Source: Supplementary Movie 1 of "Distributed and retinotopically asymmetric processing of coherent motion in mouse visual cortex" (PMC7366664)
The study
The authors use widefield and two-photon calcium imaging in awake, head-restrained mice to ask how primary visual cortex (V1) and higher visual areas respond to coherent visual motion, using natural movies and random dot patterns.

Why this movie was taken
It shows the mapping step used to define the visual areas in each mouse. Excitatory cortical neurons express the calcium sensor GCaMP6s (Emx1-Cre::ROSA-tTA::TITL-GCaMP6s), imaged through a 4 mm window over the left visual cortex. Colour shows average ΔF/F in percent (bar at top left, -5 dark to 25 pale yellow). Pale outlines are visual area boundaries from the sign-mapping procedure; individual areas are not labelled. Inset, top right: the stimulus shown to the opposite eye, a contrast-reversing checkerboard bar on grey, curved by spherical correction, drifting horizontally or vertically (four directions, 10.8° of visual field per second). Imaging field about 4 × 4 mm; no scale bar or clock is visible, and playback speed is not stated.

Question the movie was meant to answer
Where and when does cortical activity change as the bar moves through the visual field, and how does this relate to the outlined areas?

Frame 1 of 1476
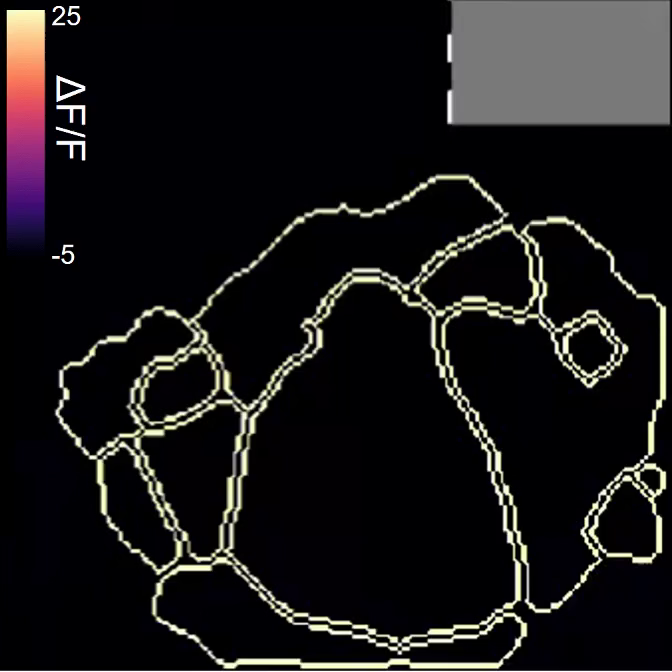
The excitatory neurons of the left visual cortex form an array of maps of the space seen mainly by the right eye. Retinal signals cross to the thalamus and reach primary visual cortex (V1), which is probably the large central outlined territory, and V1 feeds the smaller higher visual areas around it. Neighbouring neurons view neighbouring points in space, so a moving bar should drive a travelling band of activity through each map. From other work, adjoining areas often represent space in mirror-image order, and sign mapping uses these reversals to draw borders. When neurons fire, calcium enters and GCaMP6s brightens, reporting pooled spiking and local dendritic and axonal activity, with a lag and a slow decay. The flickering checkerboard keeps local contrast changing, so neurons are driven repeatedly while the bar crosses their receptive fields.

The cortex shows no visually evoked response yet: ΔF/F sits at the dark end of the scale inside every outlined area, with no focus in V1 or beyond. The vertical bar is only just entering at one edge of the display, so few receptive fields have probably been stimulated and calcium has had little time to rise. Uniform darkness cannot prove silence, because ΔF/F is relative to a baseline.

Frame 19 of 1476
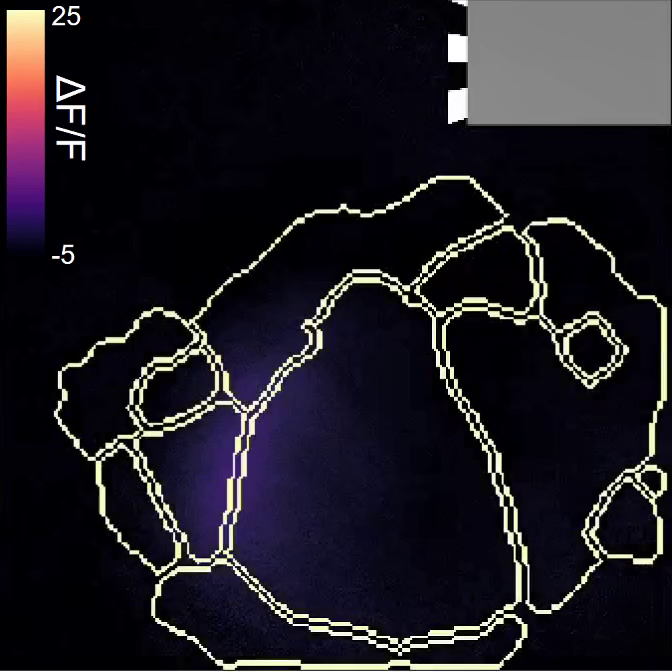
Excitatory neurons along the border between V1 and its lateral neighbour, probably area LM, have begun to respond as the bar moves further into view. GCaMP6s signal climbs at least 5 percentage points, from the clipped floor of the scale to about 0% ΔF/F, strongest along this border and reaching toward the area in front of it, while medial V1 and the medial areas stay near the dark end of the scale. From other work, this border represents the vertical meridian, so the bar is probably entering on the nasal side.

The response straddles the border because mirror-image maps meet there, placing neurons with similar receptive fields on both sides. V1 probably drives its neighbour within tens of milliseconds, too fast for GCaMP6s to show an order. Scattered light and labelled axons and dendrites could also blur the border and explain the faint haze into V1. The signal appears abruptly, but video compression may exaggerate that, so I would not read onset speed from it.

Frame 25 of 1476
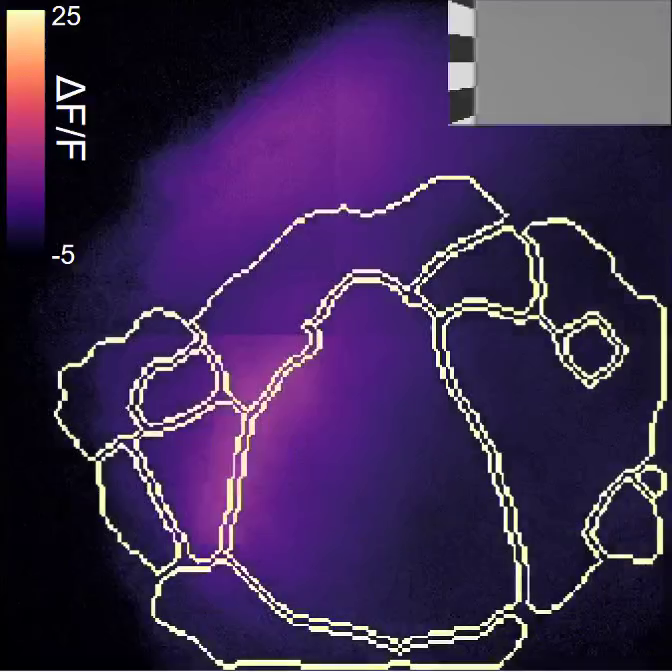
Excitatory neurons along the V1–LM border are now responding more strongly, as the bar advances and its checks reverse contrast. GCaMP6s signal there climbs from about 0% to about 7% ΔF/F, continues along V1's border with the area in front (probably RL) and shades into lateral V1. Medial V1 and the medial areas rise by only 2–3 points, which fits a bar still in nasal space. The peak remains on the border, so I see strengthening rather than clear travel.

A second, broad population brightens in front of the outlined areas, almost as strongly. Its position suggests somatosensory cortex, probably including the barrel field, so whisking or an arousal change could drive it. Such activity need not be locked to the stimulus, because an average of limited sweeps can keep spontaneous events. Blood-volume changes could also contribute. This signal alone does not show visual drive. The straight-edged step near RL is a compression boundary, so neither its shape nor the sudden onset is neural timing.

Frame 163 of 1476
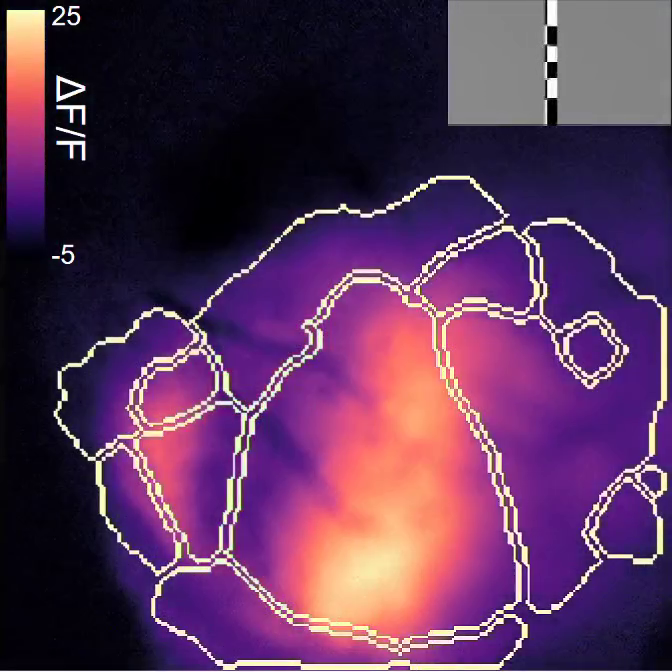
Excitatory neurons now pass the response from the lateral border into central V1 as the bar moves from nasal toward more temporal space. The GCaMP6s band first grows beside LM and RL to nearly 20% ΔF/F, then leaves the border, where signal falls to about 4%. It now fills central V1 and reaches the medial edge only anteriorly. Each group probably fires as the bar crosses its receptive fields, then dims as calcium clears; a single sweep cannot show how far the band lags the bar. In LM the response moves the opposite way, to its far lateral edge: the mirror reversal that sign mapping uses. It covers less cortex there because LM's map is smaller. Weaker signal appears medial to and behind V1, partly perhaps scattered light.

Posterior V1, which from other work represents upper visual space, responds most, at about 23%; stimulus geometry or uneven imaging could contribute. Thin dark streaks are probably vessels, not silent neurons.

The anterior signal soon fell to the floor, and the border lost about 4 points with it before recovering, so a shared event probably inflated the early border response. It then flickered back weakly at least twice (109, 148) without following the bar, which favours arousal, movement or blood-volume events over retinotopic drive.

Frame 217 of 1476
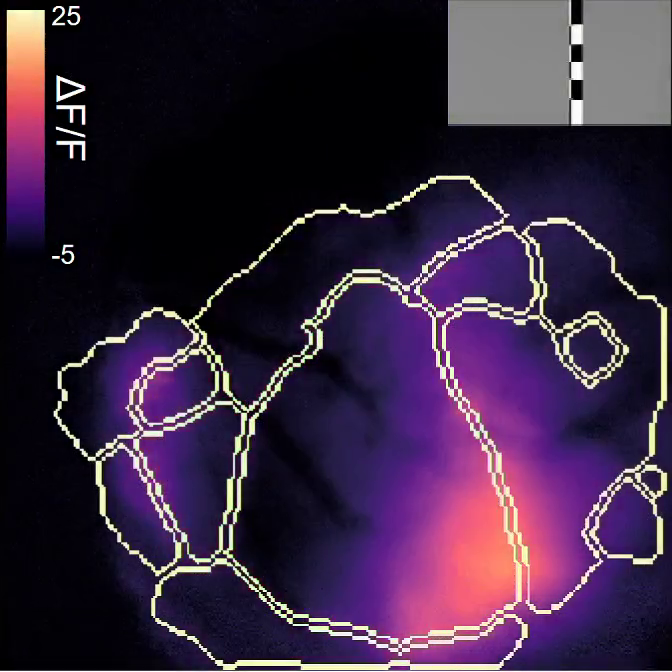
Excitatory neurons at V1's medial edge now carry the response as the bar enters more temporal space, while central V1 has dimmed toward baseline. The GCaMP6s band first shifts to the medial border, then shrinks into the posteromedial corner and falls from near the top of the scale to roughly 15%. Anterior V1 fades first, probably because V1 tapers there and the band runs out of map sooner, though weaker drive from lower temporal space is possible.

The bar has barely passed mid-display, so the remaining temporal field probably gets little V1 territory or excites it weakly, unless the displayed bar lags the real one. Signal now spills over the border into the medial area, probably PM. From other work, these maps meet at temporal space. PM's edge strip peaks about 20 frames after V1's medial edge, which suggests PM is driven too, although scattered light could add a halo.

LM's lateral response fades without returning, as central V1 does. Far medial cortex dims by about 5 points as well, perhaps losing its own drive or light scattered from V1. Cortex in front of the maps only flickers briefly midway and returns to the floor.

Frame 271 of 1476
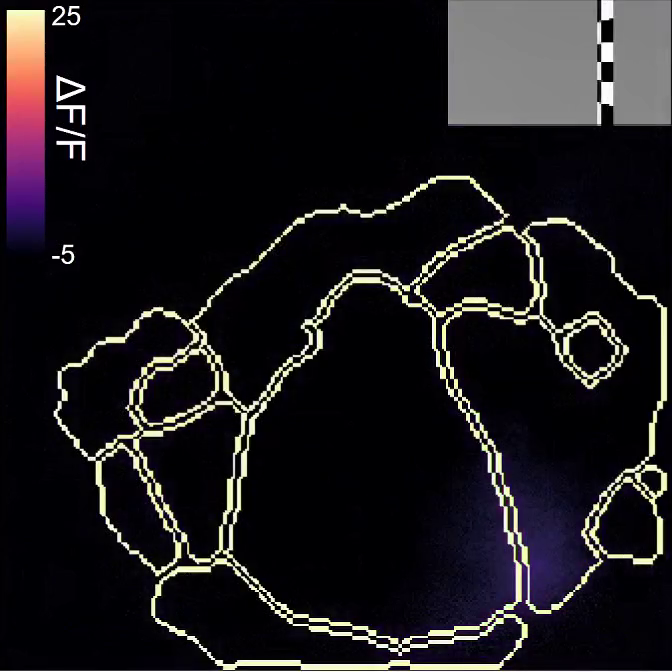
Excitatory neurons have almost stopped responding to the bar, although it is still crossing temporal space on the display. GCaMP6s signal in V1's posteromedial corner falls steadily from about 15% ΔF/F to a few percent below zero, just above the clipped floor. It mostly dims in place, as expected if the bar has passed the last well-driven receptive fields and calcium is being cleared. From about frame 241 the strip just inside probable PM outshines adjacent V1, and the faint remnant ends up mainly there. From other work, PM is biased toward lower temporal space [PMC5218535], so its neurons may respond slightly longer. Light scattered from V1 should not outshine its source, which supports true PM activity, though an earlier or larger blood-volume fall in V1 could produce the same shift.

LM and its lateral neighbours fade as well. Cortex in front of the maps brightens faintly around frame 247, then the whole field drops together within a few frames. That shared drop does not follow retinotopy, so it probably reflects arousal, blood volume or a baseline shift.

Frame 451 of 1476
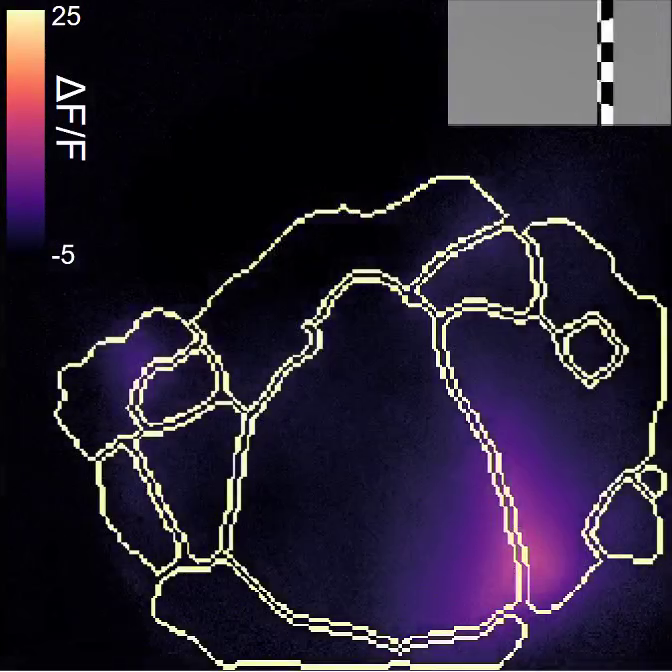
Excitatory neurons at the V1–PM border are responding again because a second sweep now brings the bar from temporal toward nasal space. After the first sweep leaves and grey follows, the maps stay near the floor until the GCaMP6s signal climbs steeply to roughly 8–10% ΔF/F. It peaks just on the PM side and grades into V1. Scatter from V1 alone should not outshine its source, so this supports real PM activity. A smaller focus just lateral to probable AL, and a faint rise near probable AM, suggest that other maps respond to temporal space too.

The bar is displayed almost exactly where it was when the first sweep's response had nearly vanished. An inset that runs late would produce this mismatch in both directions, because the real bar would already have left this position on the first sweep and come closer on the second. Sweep history could also matter: adaptation, delayed blood-volume absorption or direction preference is possible.

Cortex in front of the maps brightens weakly as the bar disappears and during grey, so bar onset cannot explain it; arousal or baseline recovery could.

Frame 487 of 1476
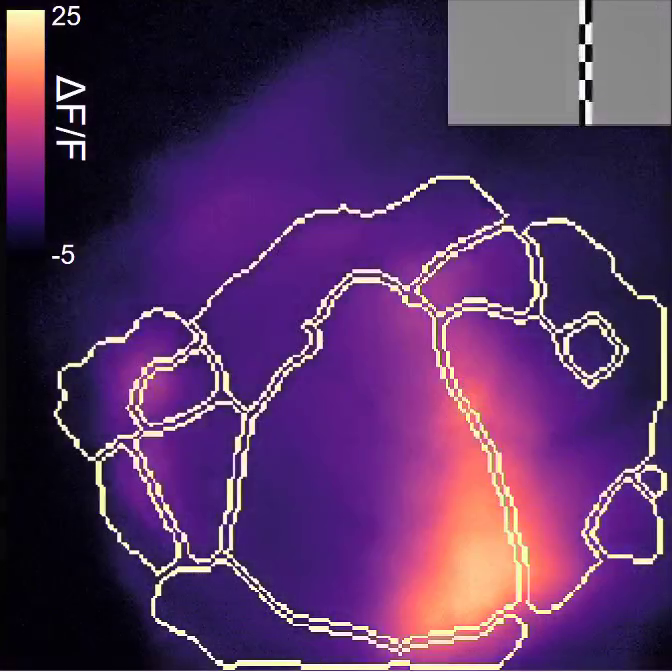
Excitatory neurons are now passing the response from the PM border into V1 as the bar moves nasalward, reversing the first sweep's order. The GCaMP6s peak crosses into posteromedial V1 and climbs above 20% ΔF/F, while the band grows forward along V1's medial edge to probable AM. Anterior V1, first to fade when the bar was leaving, is last to join now that it returns. This fits a tapered map whose anterior neurons see less far into temporal space, though weaker drive there could delay detection.

Lateral of V1, the small focus shifts medially into probable AL and LM's lateral edge brightens, opposite to V1's lateral shift, so the mirror reversal holds in this direction too.

Late in the interval, cortex in front of the maps and central V1 rise together by several percent, probably through arousal, whisking or a baseline shift, which also inflates V1's peak. Coming mid-sweep, this is another sign that the anterior signal does not depend on bar onset. Compression may sharpen its timing.

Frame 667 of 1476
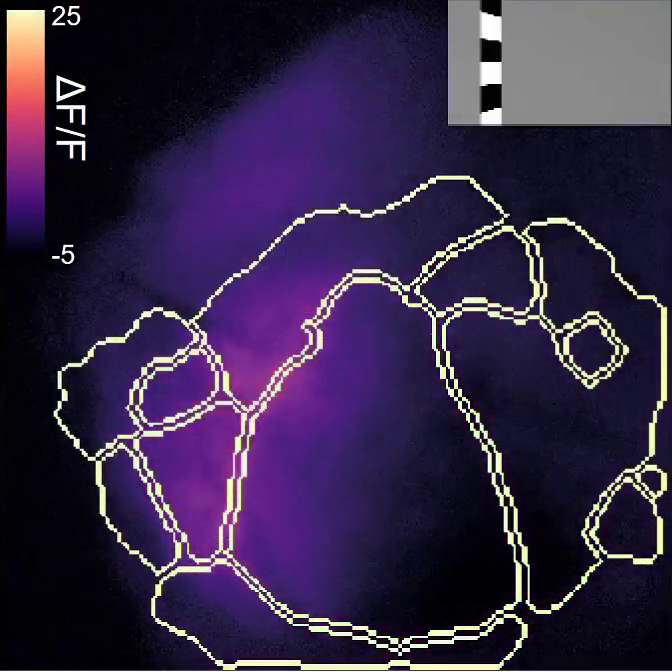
Excitatory neurons have now passed the response across V1 as the bar moves nasalward, and the V1 and LM maps meet at their shared border. The GCaMP6s band leaves the medial edge, peaks above 20% ΔF/F in central-posterior V1, then reaches lateral V1. LM's band moves medially until the two merge, and RL brightens beside them, as mirror-image maps meeting at the vertical meridian should. The signal then fades quickly, lasting longest where V1 meets RL and AL, although the bar is still on the display; it is probably entering space represented mainly by the other hemisphere.

Behind the band, medial V1 sinks to the clipped scale floor. That is the level shown before the first sweep and during grey, so it reads as a return to rest; the scale cannot reveal suppression or a blood-volume undershoot below it.

The two opposite sweeps together show that the response leads the displayed bar, by about 15–19 frames over most of the mapped cortex. Calcium delay should make it trail, so an inset running late is the simplest explanation; adaptation could contribute.

Cortex in front of the maps fluctuates independently of the band, arguing against retinotopic drive there.

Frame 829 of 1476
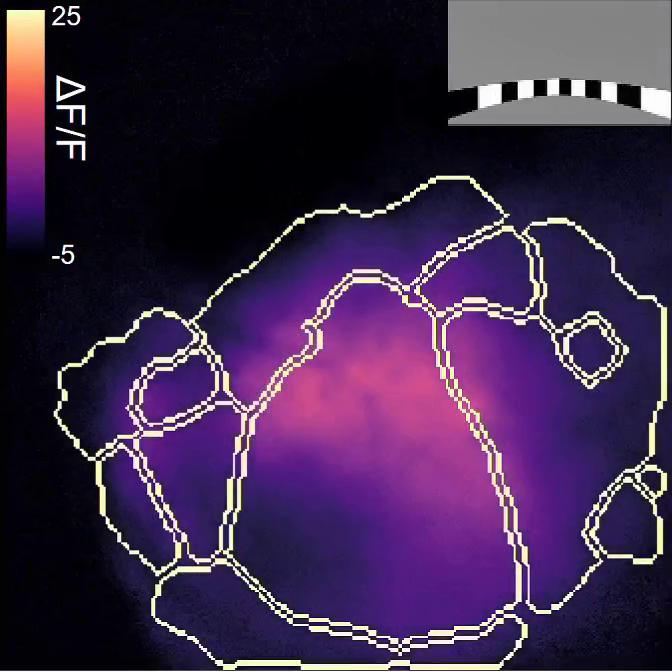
Excitatory neurons are now mapping the second axis of visual space, elevation. The maps reach the scale floor by about frame 688, before the vertical bar leaves the display. A horizontal bar then rises from below, and the main GCaMP6s response starts at V1's anterior tip. It strengthens gradually to roughly 10–12% ΔF/F as it moves into mid V1, supporting a map with lower space anterior. The bar's middle enters the display before its ends, which probably explains why a small focus widens into a band reaching both V1 borders.

The band is oblique, extending farther back medially than laterally, so equal-elevation lines probably slant across V1. A crossing point of the two bands fixes both coordinates of a cell group's receptive field, and sign mapping compares those gradients.

RL, AM and PM brighten beside V1, and a separate focus near AL favours true higher-area drive there; scatter could explain part of the rest. Cortex in front of the maps stays nearly dark as the new bar enters, so bar onset alone does not drive it.

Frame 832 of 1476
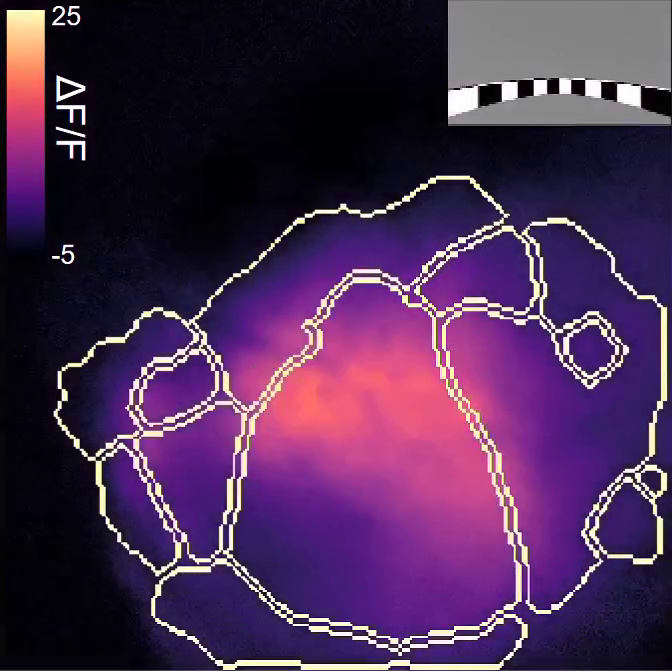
Excitatory neurons in mid V1 are responding more strongly to the rising bar, but the response is strengthening in place more than travelling. GCaMP6s signal climbs from about 10% to roughly 15% ΔF/F within a few frames, most clearly in lateral V1 beside RL and along the band's oblique arm toward PM. The bar moves up only slightly, so it probably still lies within many of the same broad receptive fields, and calcium accumulates there. Posterolateral V1 stays low, as expected if its neurons view higher space.

The checks reverse contrast over this interval and probably drive another volley of firing, but GCaMP6s is too slow for me to pair this rise with that one reversal.

AM, PM and probable AL brighten by a few percent, perhaps through their own drive plus scatter. Medial cortex, even outside the maps, lifts slightly too, so a shared arousal or baseline change may add a little; compression may exaggerate the step.

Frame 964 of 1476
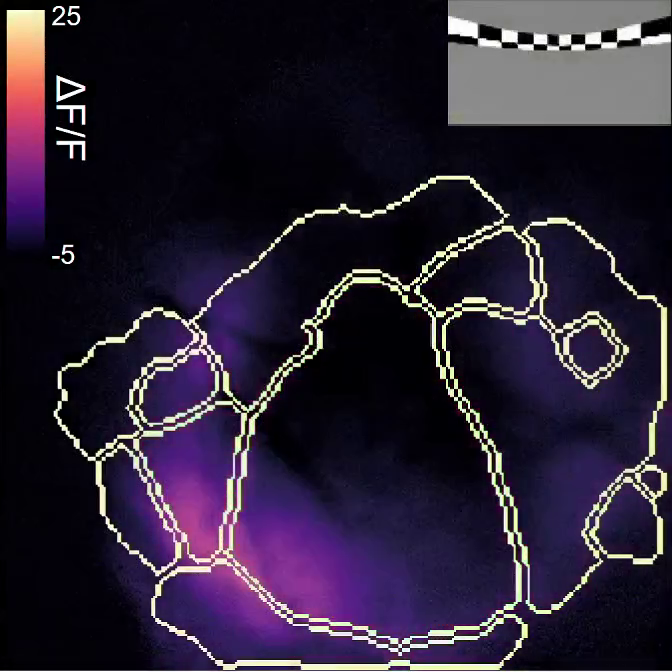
Excitatory neurons have now passed the response from mid V1 to its posterolateral corner as the bar climbs into upper space, supporting a map with elevation running front to back. The oblique GCaMP6s band brightens, then peaks near the top of the scale in posterolateral V1 with the bar just above mid-display. It then fades, first anteriorly and later medially. Cortex in front of the maps rises briefly at the peak and drops with it, so a shared arousal or blood-volume change probably inflates both that peak and the fall.

LM's response also moves backward, ending at its posterior V1 border. LM therefore shares V1's elevation direction while reversing azimuth; that combination gives opposite field signs. A faint late focus at the AL–RL border may reflect a different elevation order there.

Anterior V1 reaches the floor and most activity is gone while the bar remains visible, repeating the earlier mismatch. In other mice V1 covers only about 25–35° above and below the horizontal meridian [PMC5218535], so the bar may simply outrun the map. An inset running late would also make the response seem to end early.

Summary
Excitatory neurons in mouse visual cortex form several neighbouring maps of visual space. A bar drives successive groups as it crosses their receptive fields, and GCaMP6s reports pooled firing and local neurite activity after a calcium delay. Times are frame numbers, since playback speed is unknown.

In the first sweep, activity began at the V1–LM border (19–25), filled central V1 while LM's moved laterally (163), reached V1's medial edge (193), then faded posteromedially (217–271). In the reverse sweep, activity rose at the V1–PM border (451), entered V1 (487) and ended along the lateral border and RL (667). The rising horizontal bar first drove anterior V1 (757), then mid V1 (829–832) and posterolateral V1 and posterior LM (898–964). The final, downward sweep reversed this: posterolateral V1 and LM responded first (1150–1180), central V1 neared the top of the scale (1240–1270), and anterior V1 was last (1330–1360), before the maps returned to the floor by about 1400. Area names are inferred from position and map order.

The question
The movie answers this well. Activity changes as a travelling band: azimuth runs lateral to medial across V1 and reverses with bar direction, while elevation runs anterior to posterior along an oblique band and reverses too. LM mirrors V1's azimuth but shares its elevation direction. Combining response times from all four sweeps gives one field sign across 98% of the V1 territory sampled and the opposite sign across most of LM, RL, PM and the posterior area; AL and AM share V1's sign. PM's azimuth order reverses at the V1 border, and AL's elevation order reverses relative to LM's. Scatter makes the smaller areas less certain. The outlines came from sign mapping in this procedure, so agreement is not independent proof. The scale clips at -5%, and V1 shows that level before, between and after sweeps, so suppression behind the band cannot be judged.

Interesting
1. The response leads the displayed bar by about 15–19 frames, along both axes and across most of the mapped cortex. Calcium delay should do the reverse. Such a similar lead on both axes makes a late inset most likely; adaptation or anticipatory firing would probably vary more with place. Confidence is high for the mismatch, moderate for its cause. Photodiode-synchronised recording, with briefly flashed bars as control, would test it.

2. The strip just inside probable PM outshines adjacent V1 when the bar is temporal, both leaving (241–271) and returning (439–451). From other work, PM is biased toward lower temporal space [PMC5218535]. Confidence is moderate, because scatter and border placement matter. Two-photon imaging of cell bodies across the border would test it.

3. Cortex in front of the maps, probably including barrel cortex, lights up repeatedly at irregular times, even during grey (358), and sometimes lifts V1 with it (31, 487). Whisking, arousal or blood volume could drive this. Confidence is high that it does not follow the bar, low for its cause. Haemodynamic-corrected imaging with whisker and pupil video would separate these.

